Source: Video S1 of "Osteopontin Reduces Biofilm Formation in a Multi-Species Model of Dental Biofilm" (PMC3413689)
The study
The authors grow biofilms of five human oral bacteria (Streptococcus oralis, Actinomyces naeslundii, Streptococcus mitis, Streptococcus downei and Streptococcus sanguinis) in flow cells at 35°C, with diluted THB broth as the flow medium, and test what the milk protein osteopontin (OPN) does to them.

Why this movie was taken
It is the untreated control, a biofilm grown without OPN, to be compared with one grown with OPN. After the growth phase (roughly 26-30 h) the biofilm was stained with SYTO9, a green nucleic acid dye that labels bacteria and does not tell the species apart. Single panel: one confocal field of view, 20 µm from the biofilm-substratum interface, optical slice 1.6 µm thick, imaged repeatedly for 1000 s. The square field is 143 × 143 µm; the black side bands are outside the image. No clock or scale bar is visible in the frames seen; the frame interval is not stated.

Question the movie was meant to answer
How do the bacteria and the biofilm as a whole behave over time, in terms of cell movement and mechanical stability, when no OPN is present?

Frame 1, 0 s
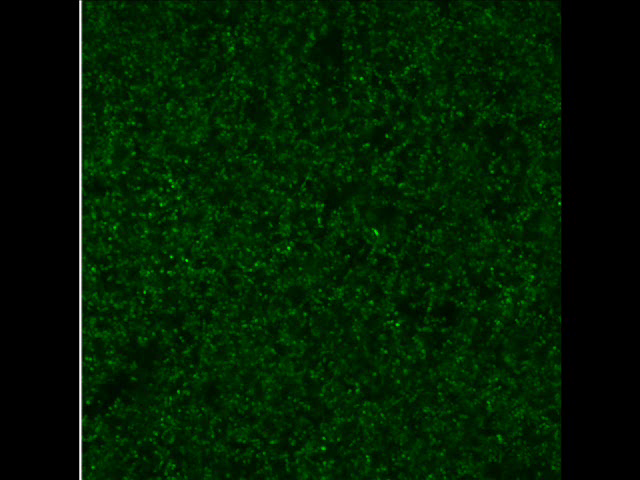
This biofilm is a community of four streptococci and *Actinomyces naeslundii*, none of which swims, although some *S. sanguinis* strains can twitch on retractable pili (PMC11121087). Its cohesion therefore depends mainly on how firmly cells hold one another. In other work, streptococcal surface proteins and *Actinomyces* fimbriae bind partner-cell receptors, and secreted polymers, including extracellular DNA, can add further links. Growth thickens the layer, while flow and thermal agitation test those bonds. OPN, a highly phosphorylated, acidic protein, could plausibly interfere with them; this OPN-free control shows how the community holds together without it.

At 20 µm above the substratum, the bacteria already fill most of the plane, so growth has built a layer many cells deep. SYTO9 marks their nucleic acids as roughly micrometre-sized points, some in pairs or short rows, as expected for dividing streptococci, although the dye cannot identify species. Diffuse signal between them probably comes largely from cells just outside the slice. Most dim gaps are 5-10 µm across, and one elongated void at the lower left is nearly 20 µm long; they hold few stained cells and may be fluid-filled channels or unstained matrix.

One frame cannot show how strong the bonds are. A free 1 µm cell in water would diffuse about a micrometre within seconds, so neighbours that keep their arrangement would indicate firm attachment, whereas jostling, collective drift or loss would indicate weak or yielding links.

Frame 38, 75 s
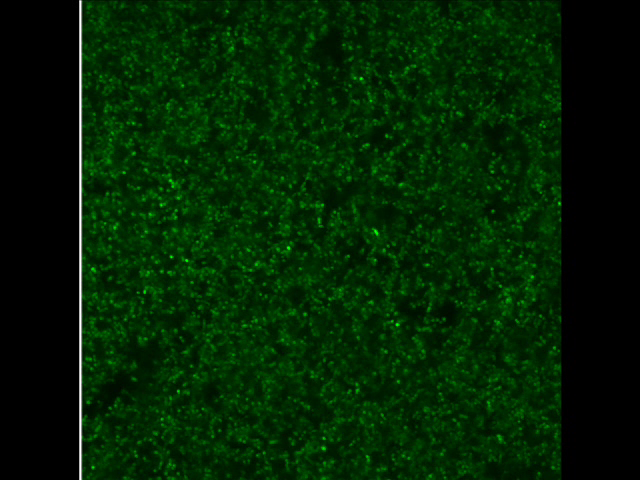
The biofilm is behaving as a cohesive solid: over about 75 s its bacteria hold their places relative to one another. Nearly all of the brightest SYTO9-stained cells remain identifiable beside the same neighbours, and I see no collective drift or sizeable loss. A free 1 µm cell would typically wander about 10 µm in this time, so these cells are strongly restrained.

Crowding alone could cage cells in the dense regions, but cells bordering the dim gaps also stay put and the gaps keep their outlines. That favours actual links, probably the adhesin-receptor contacts and matrix polymers suggested earlier, although the movie cannot tell which. It also cannot exclude wobble smaller than about half a micrometre, or quick excursions that return within the roughly 25 s between new images.

At about 51 s the whole field brightens by about a fifth in one step and in proportion, while the cell pattern stays the same. That is most likely a change in detection; growth or a shift in focus would alter the pattern or act more gradually.

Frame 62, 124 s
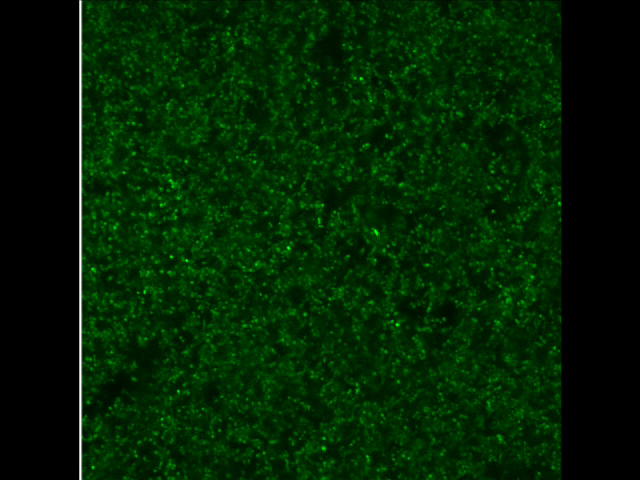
These 49 s give no new view of the biofilm. The image reached at 75 s simply stays on display, so the unchanged cells, pairs and dim gaps cannot count as further evidence of stability, and the tested record still spans only about 75 s.

That record already says something about yielding. Biofilms are generally viscoelastic, and weak, continually breaking bonds would let cells creep past one another or let gaps close. Over the first 75 s any sideways displacement stayed below roughly half a micrometre, so the links are probably either long-lived or numerous enough that broken ones re-form before a cell escapes. Slower creep, or rising and sinking of the layer, needs later images. Whether medium was flowing during imaging is not stated, so this shows stability against thermal agitation, but not necessarily against shear.

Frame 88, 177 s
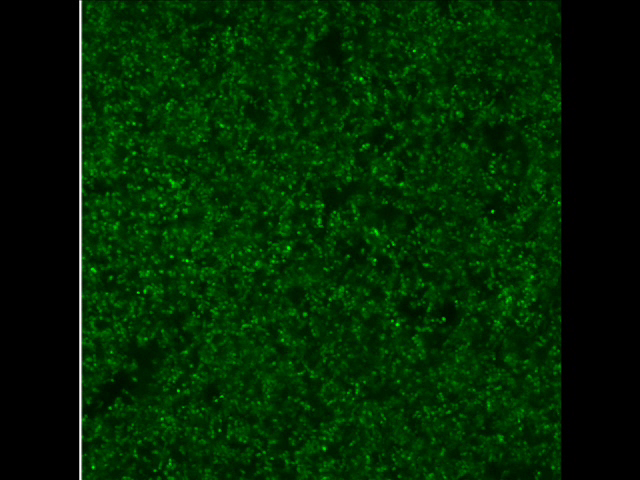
The biofilm still holds together sideways as a solid: through about three minutes most of its SYTO9-stained cells keep their neighbours, no group detaches, and the dim gaps neither close nor spread. What does change is the brightness of individual cells, in place and in opposite directions. The bright elongated cell or pair near the middle gradually dims, while a cell in the upper right strengthens and stays bright, and one member of a close pair at the left also gains signal.

Such opposing, lasting changes do not fit a uniform signal change. Most simply, the layer has shifted slightly in depth relative to the focal plane, through stage drift or slow settling or swelling of the biofilm, so some cells enter the slice as others leave. Cells tilting on flexible links, or local dye uptake and bleaching, remain possible. About a tenth of the brightest cells can no longer be matched, yet those that remain have not moved sideways, so any shift carries neighbours together. The abrupt field-wide brightening at the end again leaves the arrangement unchanged and is probably a change in detection.

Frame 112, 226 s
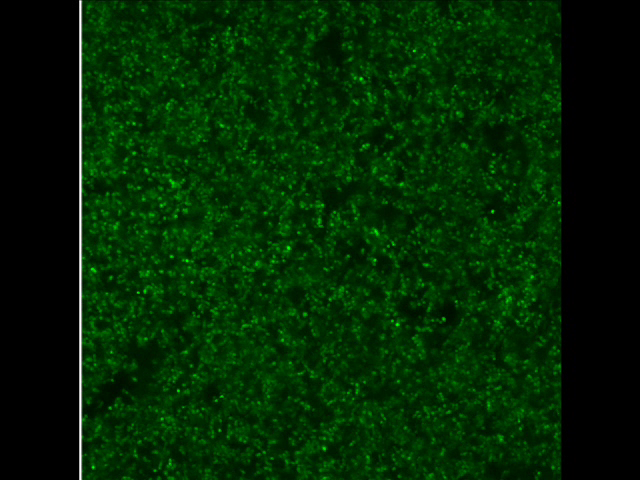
The biofilm is not tested further in these 49 s, because the image reached at 177 s stays on display. Its tested cohesion therefore still covers about three minutes, and nothing here can show whether the opposing brightness changes are continuing.

The held view does show where the next test lies. A bright cell sits at the edge of a dim gap right of centre, at the end of a short row that borders the void. With few stained neighbours on its open side, it can hardly be held by crowding alone. On a single flexible tether it would probably swing visibly once new images come; if it holds its place and orientation, several contacts or stiff, unstained matrix, which could also fill part of the gap, become the better explanation.

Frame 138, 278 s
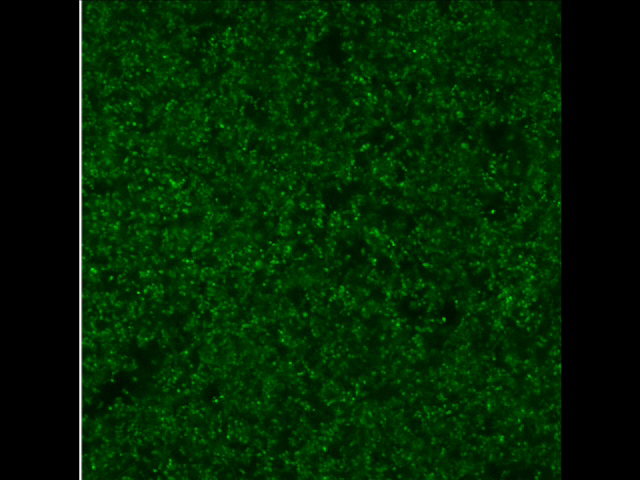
The biofilm keeps its sideways architecture for another 52 s while individual cells come and go from view. SYTO9-stained cells, including a branched cluster in the dense left part, keep their neighbours, and the dim gaps keep their outlines. I see no cell hopping, local collapse or detachment.

The whole field fades by about 5%, but unevenly. The central pair and several other bright cells weaken in place, while about as many cells strengthen relative to the field, among them one beside the uppermost gap. The cell at the gap's edge right of centre and the one in the upper right stay prominent. Bleaching probably contributes to the overall fading, but cannot make cells brighter; a slow shift in depth, carrying cells in and out of the slice, explains both. Only a little over half of the brightest cells of the first image can still be found, so the turnover is becoming substantial. Because neighbours keep their spacing, the layer would be moving as a connected body; stage drift would look the same. Fading in place is therefore not evidence of cell loss.

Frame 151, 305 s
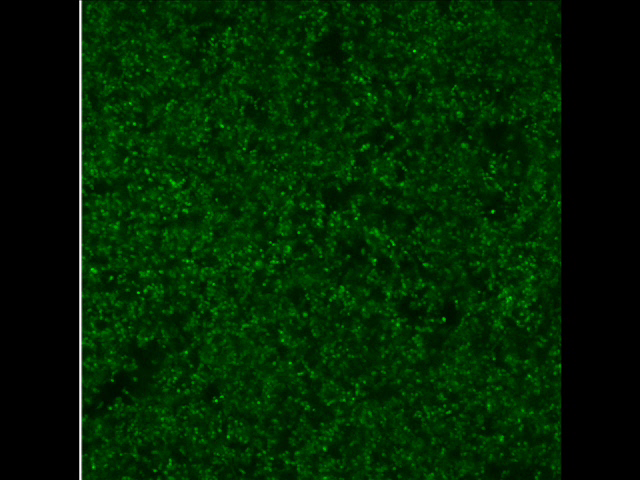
The biofilm did not visibly rearrange over these 27 s: its cells keep their places from one image to the next. The branched cluster in the dense left part keeps its angle and its neighbours, and the cell at the edge of the gap right of centre stays put. A free 1 µm cell would have wandered several micrometres, comparable to the width of the gaps. None of the cells I can follow crosses into a gap, which suggests that escape from the network is rare on this timescale.

The cells dim very slightly and evenly across the field, without the clear winners and losers seen earlier. This fits bleaching or signal fluctuation as well as a further small shift in depth, so this interval does not strengthen the case for vertical movement. Growth could also continue: if these bacteria divided about once an hour, they would add only some 6% in five minutes, hard to see as new cells, but if the layer below expanded mainly upward it could lift this plane by about a micrometre.

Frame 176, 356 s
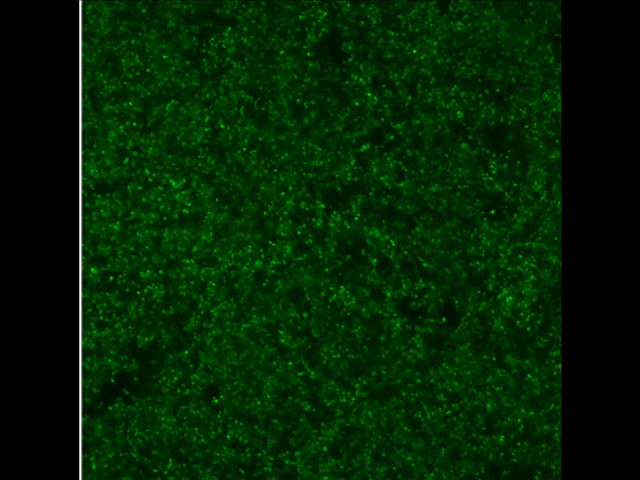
The biofilm did not visibly rearrange over these 51 s, and nearly all of its bright cells keep their neighbours from one image to the next. In the dense left part, the branched cluster keeps both arms and its angle as it fades, and the small cells around it keep their spacing. If links there were giving way, I would expect the arms to swing or nearby cells to slide into new positions. Neither happens, so the fading is not a sign of local failure.

The SYTO9 signal declines by about 4% across the whole field, while the cell at the edge of the gap right of centre and the one in the upper right remain prominent. Bleaching, combined with the slow shift in depth, could explain this; fewer than half of the brightest cells of the first image can still be found. The decline is not evidence of dying cells, because SYTO9 labels live and dead bacteria alike. The movie therefore shows persistent cohesion between successive images, but not whether metabolism is needed to maintain it.

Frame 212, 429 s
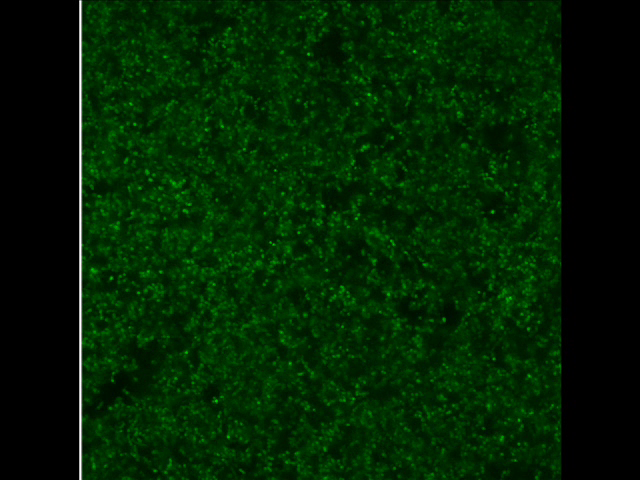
The biofilm did not visibly rearrange over this interval, although only one new image, at about 380 s, arrives in these 73 s. The branched cluster in the dense left part and the cell at the edge of the gap right of centre hold their places. So do the paired cells beside a small void in the lower left, another spot where crowding is one-sided. No stained cell settles in or bridges a gap.

This duration still limits what can be said about the links. In other work, biofilms under load commonly relax over about 18 minutes (PMC8352988), longer than this record so far. The community therefore behaves as an elastic solid on the timescale seen, but slow creep under sustained flow remains untested.

SYTO9 signal weakens slightly in places without any cell moving sideways, which fits continued bleaching or a small change in focus and does not indicate detachment.

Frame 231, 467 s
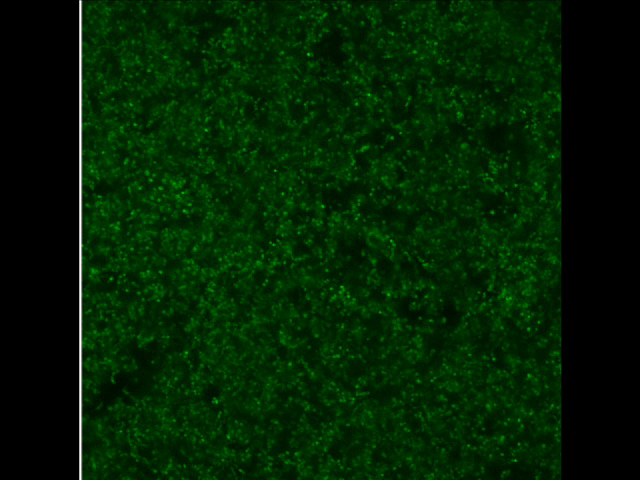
The biofilm holds its arrangement sideways for another 38 s, bringing the record to nearly eight minutes. The branched cluster in the dense left part fades but keeps its neighbours, and the gap outlines, including the large void at the lower left, are unchanged.

The SYTO9 signal again changes unequally. The cell at the gap's edge right of centre and the one in the upper part, which had stayed prominent through earlier fading, now weaken too, while a cell beside the uppermost gap gains signal in place and stays bright. Bleaching can explain the general decline but not this gain, so a small shift in depth probably contributes, carrying some cells out of the slice and others in; local dye uptake remains possible. My explanation at 429 s, that the fading fits either bleaching or refocusing, can now lean towards both acting together.

Stage drift and slow settling or swelling still look alike here. In either case, neighbours keep their spacing, so there is no sign of links failing.

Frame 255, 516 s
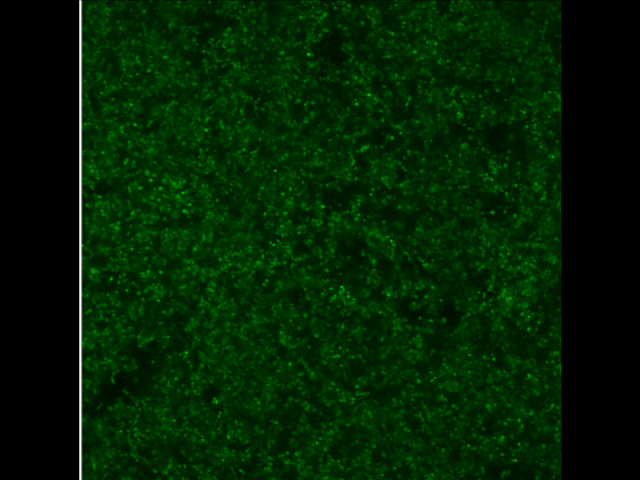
These 49 s give no new view of the biofilm, because the image reached at 467 s stays on display; the tested record therefore still ends just under eight minutes.

The held view does show two kinds of structure within the layer. A beaded row of cells about 8 µm long, probably a streptococcal chain, runs beside a dim gap in the middle. Chains of cocci can flex at the joints between cells, so one attached at only one end would probably sway; whether this one is pinned at several points, by neighbours or by unstained matrix, needs a later image to judge. Below it lies a smooth rod about 4 µm long. Its shape would suit *Actinomyces*, although SYTO9 cannot confirm this and unresolved cocci could look similar.

The steady SYTO9 signal is equally uninformative here, so nothing in this interval bears on whether the shift in depth continues.

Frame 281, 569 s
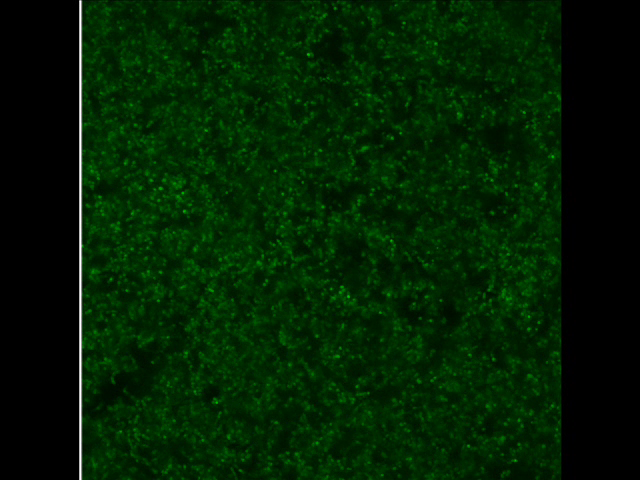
The biofilm did not visibly rearrange sideways over these 53 s. In the dense left part, the cluster and the scattered single cells below it hold the same spacing. The paired cells beside the small lower-left void also stay put, the beaded row in the middle keeps its line, and no stained cell enters a gap. Any displacement is far below a cell diameter and shared by the whole field, so there is no sign of cells creeping past one another.

Individual SYTO9-stained cells again change in opposite directions. Several bright cells in the left part and upper middle dim in place, and the beaded row becomes less distinct without bending. A few cells gain instead, including one in the tight cluster just below the middle and one above the uppermost gap. Bleaching explains the general 4% decline but not the gains, so the shift in depth is probably continuing. It has now replaced most of what was first in view: few of the brightest cells at 0 s can still be matched, so cohesion is established by linking successive images, not by following the same cells for nine minutes.

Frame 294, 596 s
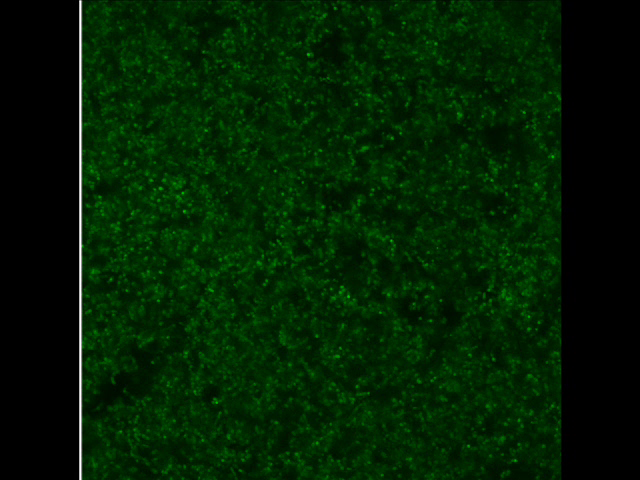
The biofilm did not visibly rearrange over these 27 s. The lower right, where the layer is more open, gives a useful test: several SYTO9-stained cells stand apart from one another around two neighbouring dim gaps, with little visible contact in this plane. They still keep their spacing, and neither gap changes outline. Crowding within the plane can hardly hold them, so they are probably anchored to cells above or below the slice, or to unstained matrix between them. The smooth rod nearby also keeps its angle.

SYTO9 signal weakens slightly, including in a cell below these gaps, but no cell moves sideways or clearly brightens. Bleaching or a small change in focus is enough to explain this, so the interval adds no evidence of detachment, settling or swelling.

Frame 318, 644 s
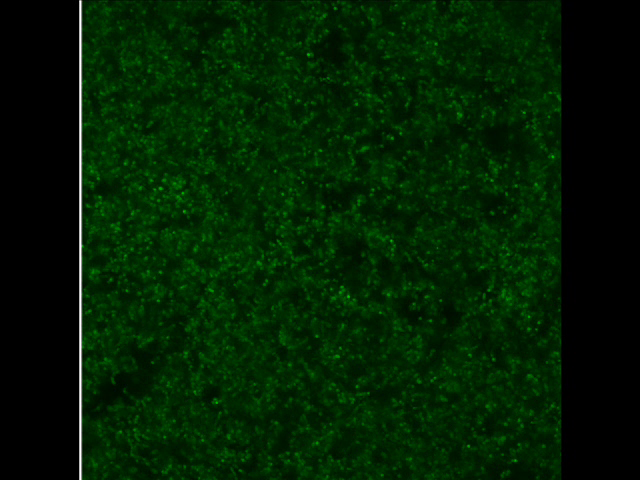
The biofilm did not visibly rearrange over these 48 s. In the dense left part, the brightest SYTO9-stained cells and the smaller ones around them keep their spacing, and the pair beside the small lower-left void stays at its edge. A given cell can be followed for several minutes before it leaves the slice, and in that time it moves sideways by no more than about half a micrometre, so any wandering is thousands of times slower than free diffusion of a 1 µm cell. The record has also entered the range of the relaxation time cited earlier, but creep over that long cannot be judged cell by cell, and the load here, if any, remains unknown.

SYTO9 signal weakens slightly across the field, and the smooth rod at the lower right becomes fainter without turning or moving. With no clear gains elsewhere, bleaching or a small focus change is enough to explain this, and nothing points to detachment.

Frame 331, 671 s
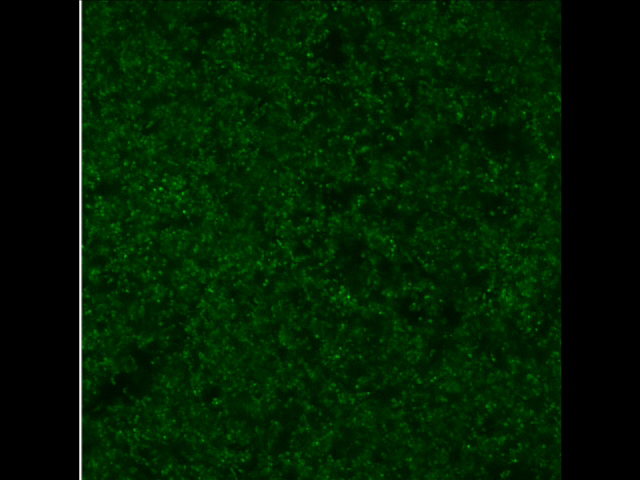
The biofilm did not visibly rearrange over these 27 s. The large void at the lower left adds a useful case: a faint group of SYTO9-stained cells projects from its edge into the dim space, yet keeps its outline and position. If the void were open fluid and the group hung from a narrow attachment, thermal agitation or any flow would probably make it sway. It is therefore more likely braced by cells above or below the slice, or by unstained matrix, as suggested for the smaller gaps.

In the dense left part, the brightest cells dim slightly but keep their spacing, and the pair beside the small lower-left void also weakens in place. I see no clear, lasting gains, so bleaching or a small focus change remains sufficient, with no sign of detachment.

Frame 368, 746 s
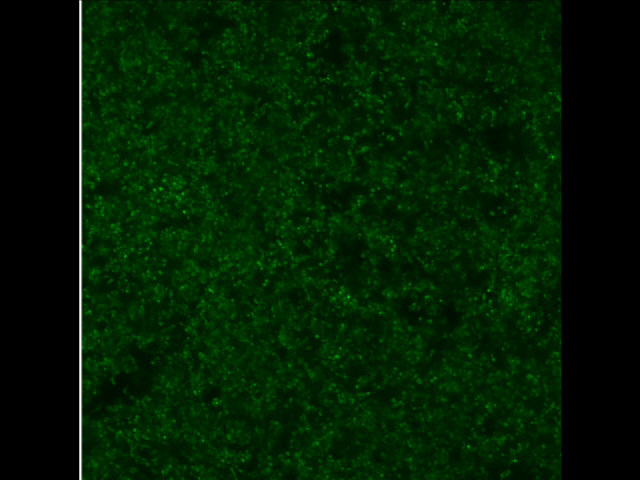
The biofilm did not visibly rearrange over this interval, although only one new image, at about 722 s, arrives in these 75 s. A short rod or unresolved chain, about 3 µm long, lies beside a small dim gap in the upper part of the dense left region and tests rotation as well as displacement. Free in fluid, a particle of that size would turn substantially within several seconds, yet this one lies at the same angle in both views. A single flexible contact would probably let it pivot, so it is more likely held at several points or embedded in unstained matrix.

The brightest SYTO9-stained cells below it also keep their spacing, as does the pair beside the small lower-left void. Signal weakens slightly and fairly evenly, without clear lasting gains. Bleaching is enough to explain this, and nothing points to detachment or a further shift in depth.

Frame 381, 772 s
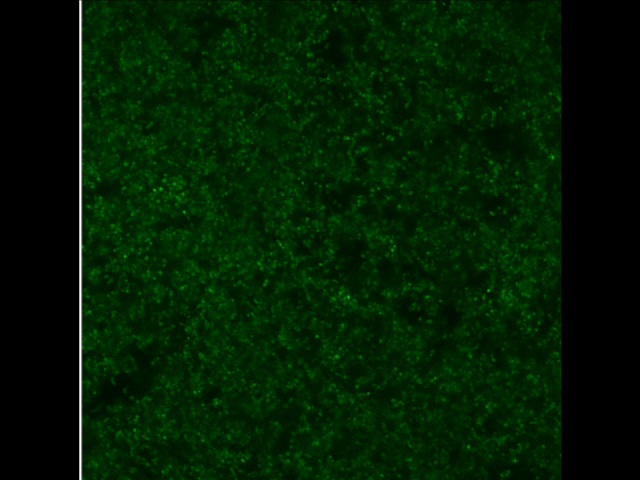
The biofilm did not visibly rearrange over these 26 s. A curved row of SYTO9-stained cells in the upper middle, probably a streptococcal chain, keeps its bend, and a tight cluster at the edge of the central gap keeps its spacing and does not spread into the dim space. A loosely held chain would change its curvature as thermal agitation flexed its joints, so this one is probably pinned along its length by neighbours or unstained matrix.

SYTO9 signal falls by about 3% across the field, in the cells and in the diffuse haze between them. A small shift in depth would mainly swap individual cells in and out of the slice and should barely alter haze from a thick layer. The shared decline therefore favours bleaching or a signal fluctuation as its main cause, though a slow shift could continue alongside it, and it gives no evidence of cell loss.

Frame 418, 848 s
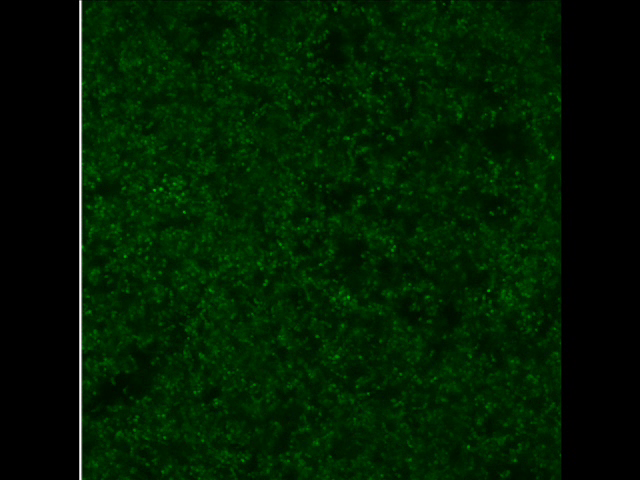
The biofilm did not visibly rearrange over this interval, in which one new image, at about 823 s, arrives. The bright cells in the dense left part keep their spacing, as do those around the more open gaps on the right, so cohesion does not depend visibly on local packing. The faint group projecting into the large lower-left void also stays in place.

Over the longer record, the bacteria in view are no longer those of the first image: its brightest cells can now hardly be matched better than by chance, although each image closely resembles the one before. That gradual replacement is what a slow shift through the 1.6 µm slice would produce. Growth is one candidate. If the layer below the focal plane doubled hourly and expanded mainly upward, this plane would have risen roughly 3 µm, enough for such turnover. Settling, swelling or stage drift would look the same, so the turnover neither proves growth nor shows that the deeper cells grow slowly.

SYTO9 signal weakens at most slightly in this interval, with no lasting gains or sign of detachment.

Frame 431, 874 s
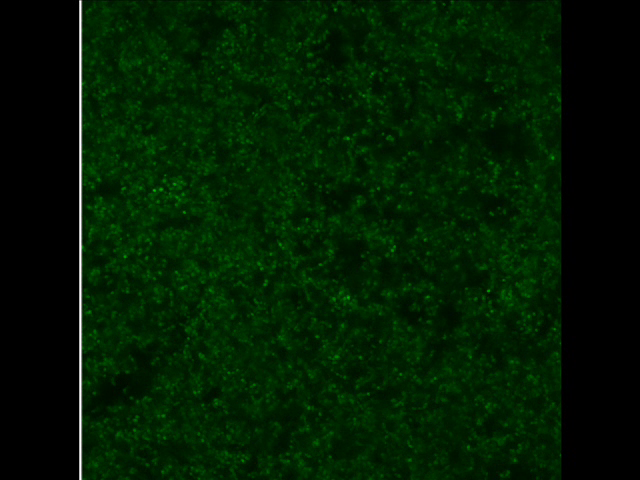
The biofilm did not visibly rearrange over these 26 s. In the dense left part, the short rod or chain beside the small dim gap keeps the angle noted earlier. A slender row near the upper middle also keeps its line, and the brightest cells between them hold their spacing. Neither turning nor sliding is visible, which again fits attachment at several points.

SYTO9 signal falls by about 2% over the whole field, without clear gains. Bleaching or a signal fluctuation is enough to explain this, and nothing indicates detachment.

Growth as a cause of the slow turnover needs a caution: SYTO9 binds nucleic acids and has been found to inhibit growth of other bacteria (PMC4243816), and repeated illumination might slow the cells too. What happens during imaging therefore says little about how fast this layer was growing before staining.

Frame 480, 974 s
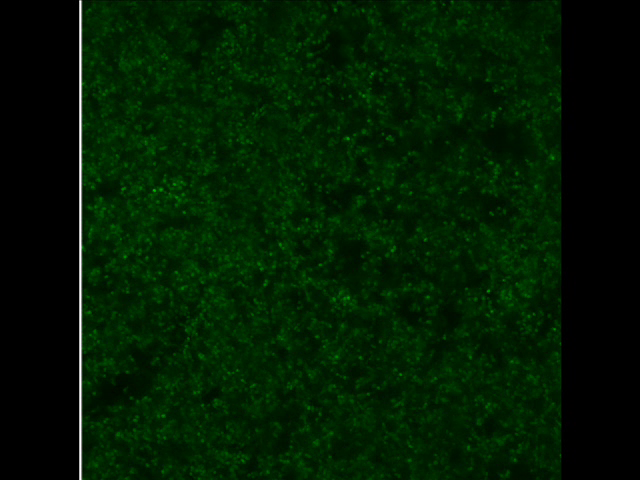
The biofilm did not visibly rearrange sideways over these 100 s, a run of three new images. In the dense left part, the two brightest SYTO9-stained cells remain side by side at the edge of their cluster. The cells around them keep their spacing, the short row toward the upper middle keeps its slant, and the small void nearby neither fills nor widens. The links, whatever their chemistry, therefore show no sign of weakening late in the record.

SYTO9 signal declines gradually, by about 3%, in cells and haze alike, without clear gains, which again favours bleaching over detachment.

This sets the baseline for the comparison with OPN: without it, cells stay fixed sideways while their signal fades and, over minutes, some leave the slice as others enter. Fading or slow replacement in an OPN-grown biofilm would therefore not by itself show weaker cohesion, whereas cells jostling, sliding past one another or leaving would. The control cannot show which bonds matter, or how they would withstand stronger shear.

